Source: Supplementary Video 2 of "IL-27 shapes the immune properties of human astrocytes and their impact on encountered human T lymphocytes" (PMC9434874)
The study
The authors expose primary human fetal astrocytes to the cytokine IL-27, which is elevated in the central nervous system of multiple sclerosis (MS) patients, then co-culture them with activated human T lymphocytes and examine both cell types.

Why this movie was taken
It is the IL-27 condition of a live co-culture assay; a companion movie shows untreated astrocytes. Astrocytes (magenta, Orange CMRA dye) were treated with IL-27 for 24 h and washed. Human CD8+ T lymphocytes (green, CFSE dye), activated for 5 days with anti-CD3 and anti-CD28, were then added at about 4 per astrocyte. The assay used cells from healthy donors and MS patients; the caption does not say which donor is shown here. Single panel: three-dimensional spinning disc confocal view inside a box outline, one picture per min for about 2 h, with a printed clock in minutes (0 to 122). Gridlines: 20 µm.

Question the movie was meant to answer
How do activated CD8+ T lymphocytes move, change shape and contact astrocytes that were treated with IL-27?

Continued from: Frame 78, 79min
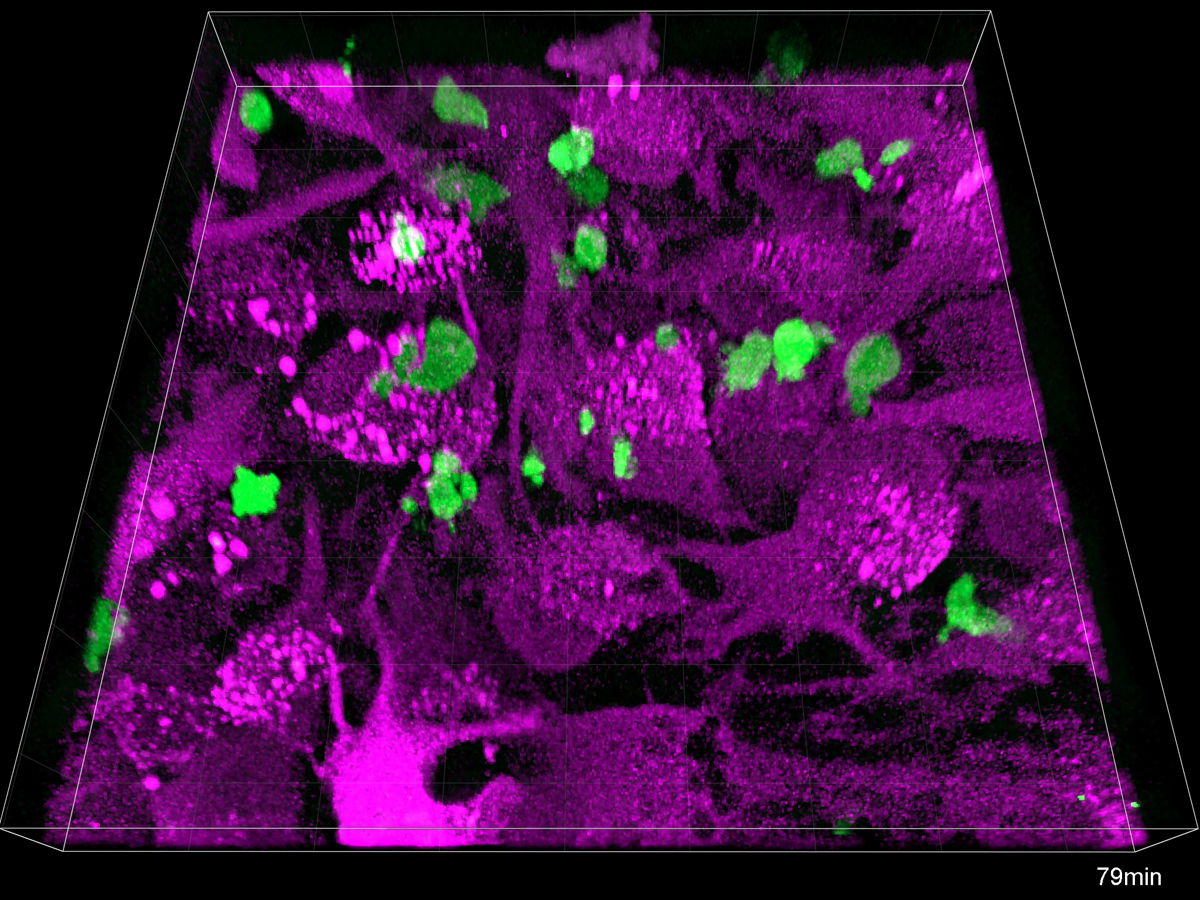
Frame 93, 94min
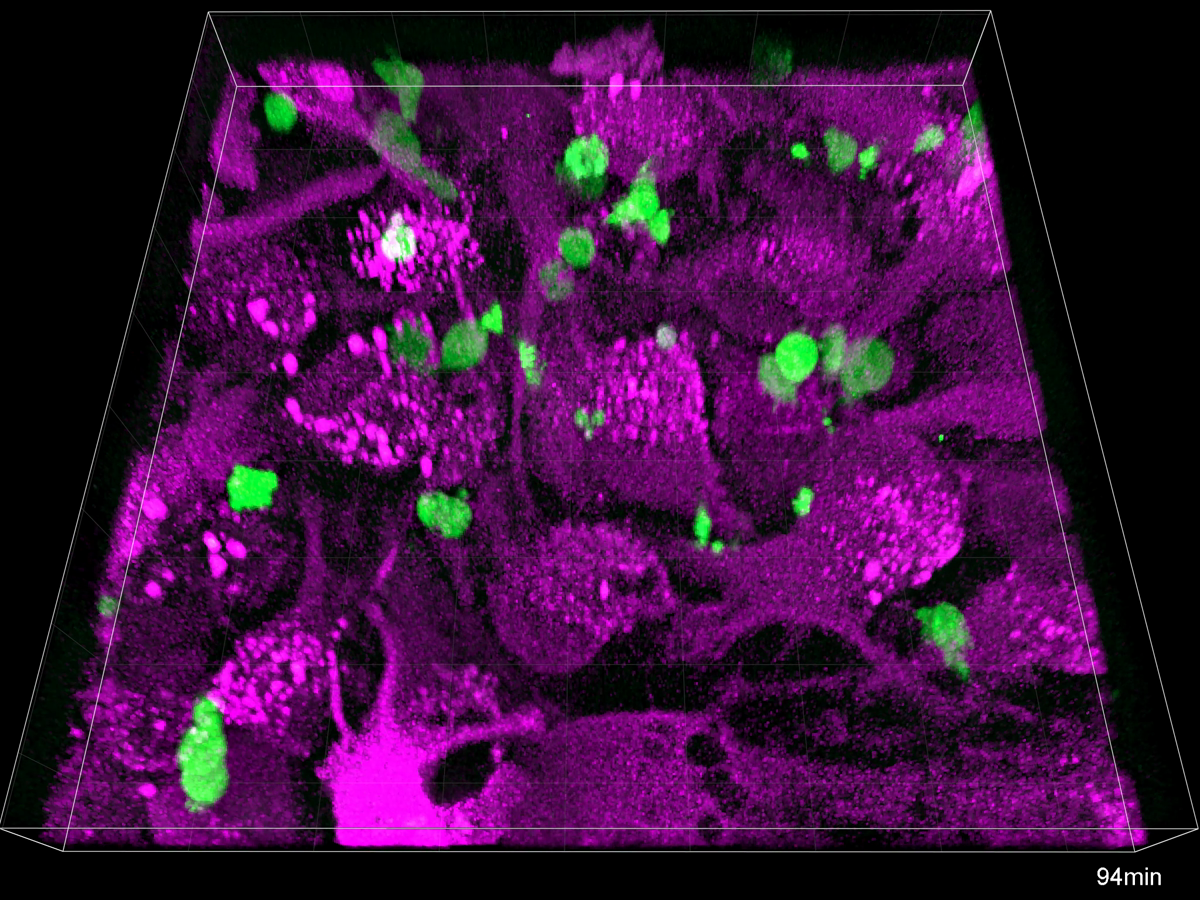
The activated CD8+ T lymphocytes continue to combine anchored probing, stillness and directed crawling. The crawler hugging the oval cell sends a tail toward the pale neighbour, stays until about 86 min and lies against that neighbour by 90 min, leaving the oval cell smooth and round: one lymphocyte can hand itself from partner to partner.

On the second granule-rich astrocyte, the large lymphocyte outline resolves into two rounded bodies by 92 min. Two overlapping cells probably drew apart; division is possible, but no cleavage is clear. At that astrocyte's near margin, a lobed lymphocyte sprouts fingers around 84 min and compacts without leaving. A newcomer near the rear astrocyte remodels from about 81 min onward almost in place, consistent with actin-driven probing around an adhesion.

The fading round body on the central astrocyte stays put and keeps gaining CMRA-channel signal, and a small piece on the same astrocyte's granules breaks into about three dim pieces by 84 min. Both fit breakdown of dead lymphocyte material, perhaps inside the astrocyte, though no death marker shows it. By contrast, two small CFSE-positive bodies take successive paths along one thin astrocyte process, perhaps using it as a track, so not all small bodies are inert. A ragged lymphocyte entering at the near corner becomes a smooth, elongated cell within two minutes. The astrocyte bodies remain.

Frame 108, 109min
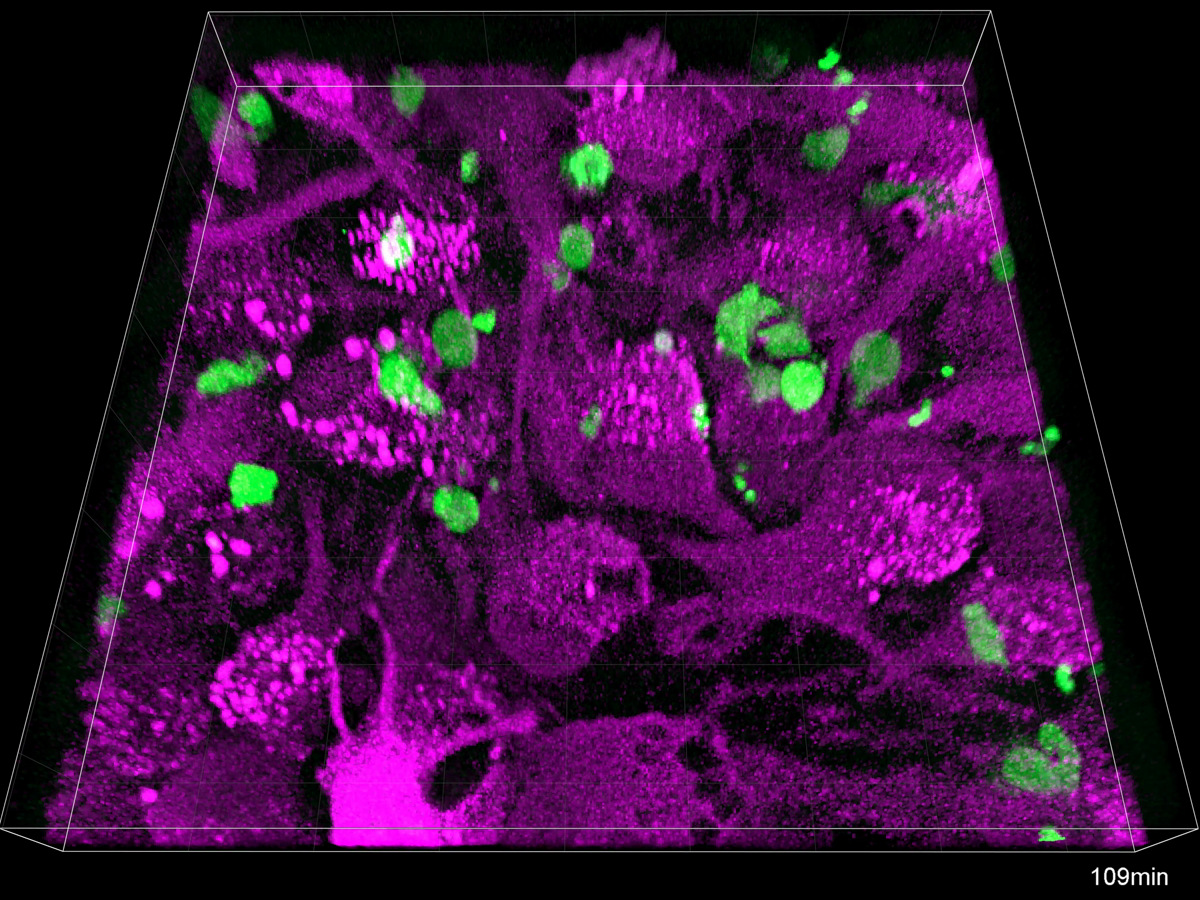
One activated CD8+ T lymphocyte switches from fast crawling to local probing, fitting contact-dependent slowing. The smooth cell from the near corner becomes ragged by 96 min, reaches the second granule-rich astrocyte by 99 min, then changes shape there through 109 min beside lymphocytes already present. Adhesion, perhaps through LFA-1, could slow it; crowding is another explanation.

The opposite switch happens near the rear astrocyte: the lymphocyte that had been remodelling in place leaves around 96–99 min and joins the oval cell's group by 109 min, so its earlier anchoring was reversible. The oval cell stays compact as these neighbours bend around it.

A string of small CFSE-positive bodies enters at the near edge around 99 min, advances, and scatters into separate beads by 104–106 min. Separate fragments now seem likelier than one stretched, partly hidden lymphocyte.

An astrocyte beside the near gap does change form: between about 94 and 107 min its branched margin pulls away from the neighbouring process and its outline rounds up, so the gap beside it opens further. No lymphocyte touches it visibly during this, and spontaneous remodelling is as likely as a T-cell effect.

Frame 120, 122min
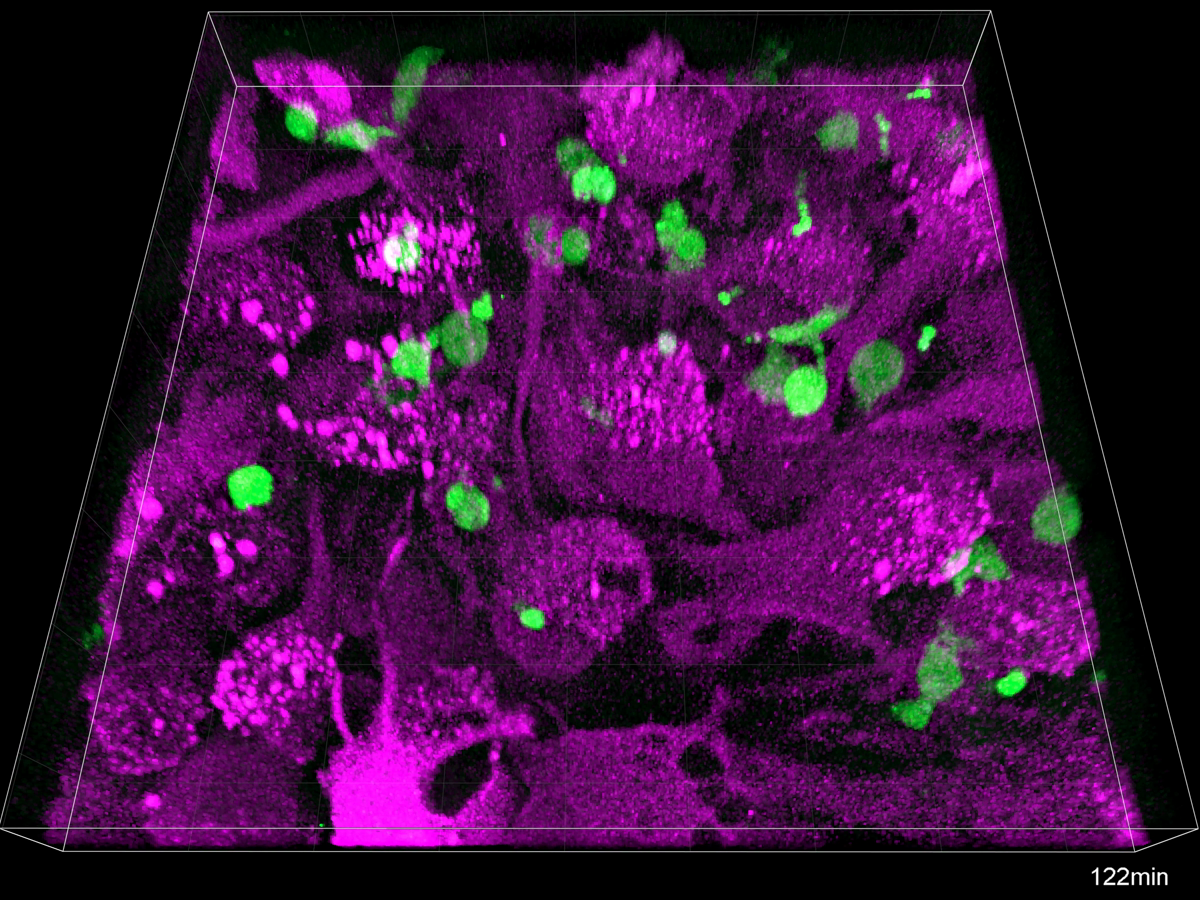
The activated CD8+ T lymphocytes end the two hours still motile and probing, so the IL-27-treated layer has not arrested them all. A crawler passes the flank of the first granule-rich astrocyte by 114 min, follows a thick process to its junction, meets a paler lymphocyte there at about 120–121 min and stretches toward the astrocyte at the back corner at 122 min, as if guided by the process. A large lobed member of the oval cell's group leaves by about 112 min, so that contact was also temporary, while the oval cell stays compact.

On the second granule-rich astrocyte, a lymphocyte bends, compacts, throws out broad arms at 120 min and compacts again almost in place, consistent with repeated actin protrusion around an adhesion. Near the corner, a three-armed cell becomes a dumbbell as it advances, perhaps squeezing through confined space.

A small CFSE-positive body travels steadily from the near edge onto the rounded astrocyte, favouring a small cell or motile fragment over debris. That astrocyte stays rounded and the gap beside it stays wide, but no astrocyte body is lost. Sublethal effects would be invisible here, and IL-27's contribution still needs the untreated comparison.

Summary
Activated CD8+ T lymphocytes sample the IL-27-treated astrocyte layer by alternating rapid, amoeboid-looking crawling with anchored probing and rest. The group on the first granule-rich astrocyte mostly dispersed by 3 min, while one lymphocyte remained over its granules to 122 min. A spherical lymphocyte that landed by 26 min broke symmetry at 29 min and crawled about 40 µm by 34 min. A broad, pale lymphocyte crossed several astrocyte territories between 48 and 57 min at roughly 11 µm/min. Lymphocytes also met one another, and a changing group formed around the inert oval cell from 51 min. These match the scanning, poking and round behaviours the same kind of co-culture showed with untreated and IL-1β-treated astrocytes (PMC8100528).

The astrocyte bodies persist but the layer remodels. The gap between near-edge astrocytes widens steadily, from about 38% to 59% of that strip, and one astrocyte beside it rounds up between 94 and 107 min. The hole beside the very bright astrocyte was there from the start. Lasting contact need not mean killing, which dye loading alone does not measure.

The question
The movie answers this largely for movement and shape: fast crossings (48–57 and 72–74 min), switching from rest to crawling (26–34 min) and from crawling to local probing (94–109 min), with round, lobed, rod-like, hooked or three-armed shapes replacing each other within minutes. Contacts range from a few minutes (16–21 min, between lymphocytes) to the whole movie. In the untreated companion, lymphocytes also crawl, stretch and cross astrocytes, but fewer stay put: after 10 min about 20% of the lymphocyte area is still covered, against about 45% here. With one field each and unknown donors, this cannot be credited to IL-27. Contact remains inferred from overlap, and neither adhesion molecules nor killing is labelled.

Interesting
First, some lymphocytes look dim with astrocyte granules across them (14, 36 and 48–57 min), suggesting migration beneath astrocytes, which PMC8100528 reports in this assay. There CFSE was loaded after activation; if so here, dye dilution by earlier division would not explain dim cells. Confidence is moderate, because projection could mimic this; orthogonal sections with membrane labels would test it.

Second, small CFSE-positive bodies behave in two ways. Some travel, even along one process (79–94 min). Others stay on the central astrocyte: one abruptly loses CFSE signal and gains CMRA-channel signal (76–84 min), another breaks up by 84 min. The fading is certain; dying lymphocytes, perhaps engulfed by the astrocyte, are a guess. A death dye and a pH-insensitive T-cell label would test it.

Third, the near-edge gap opens while other gaps fill and overall astrocyte signal is steady, so bleaching is not the cause. The untreated layer remodels about as much, so spontaneous astrocyte movement is the simplest reading. Confidence in the opening is high, and in its cause low. Treated astrocytes imaged without T cells would separate these.

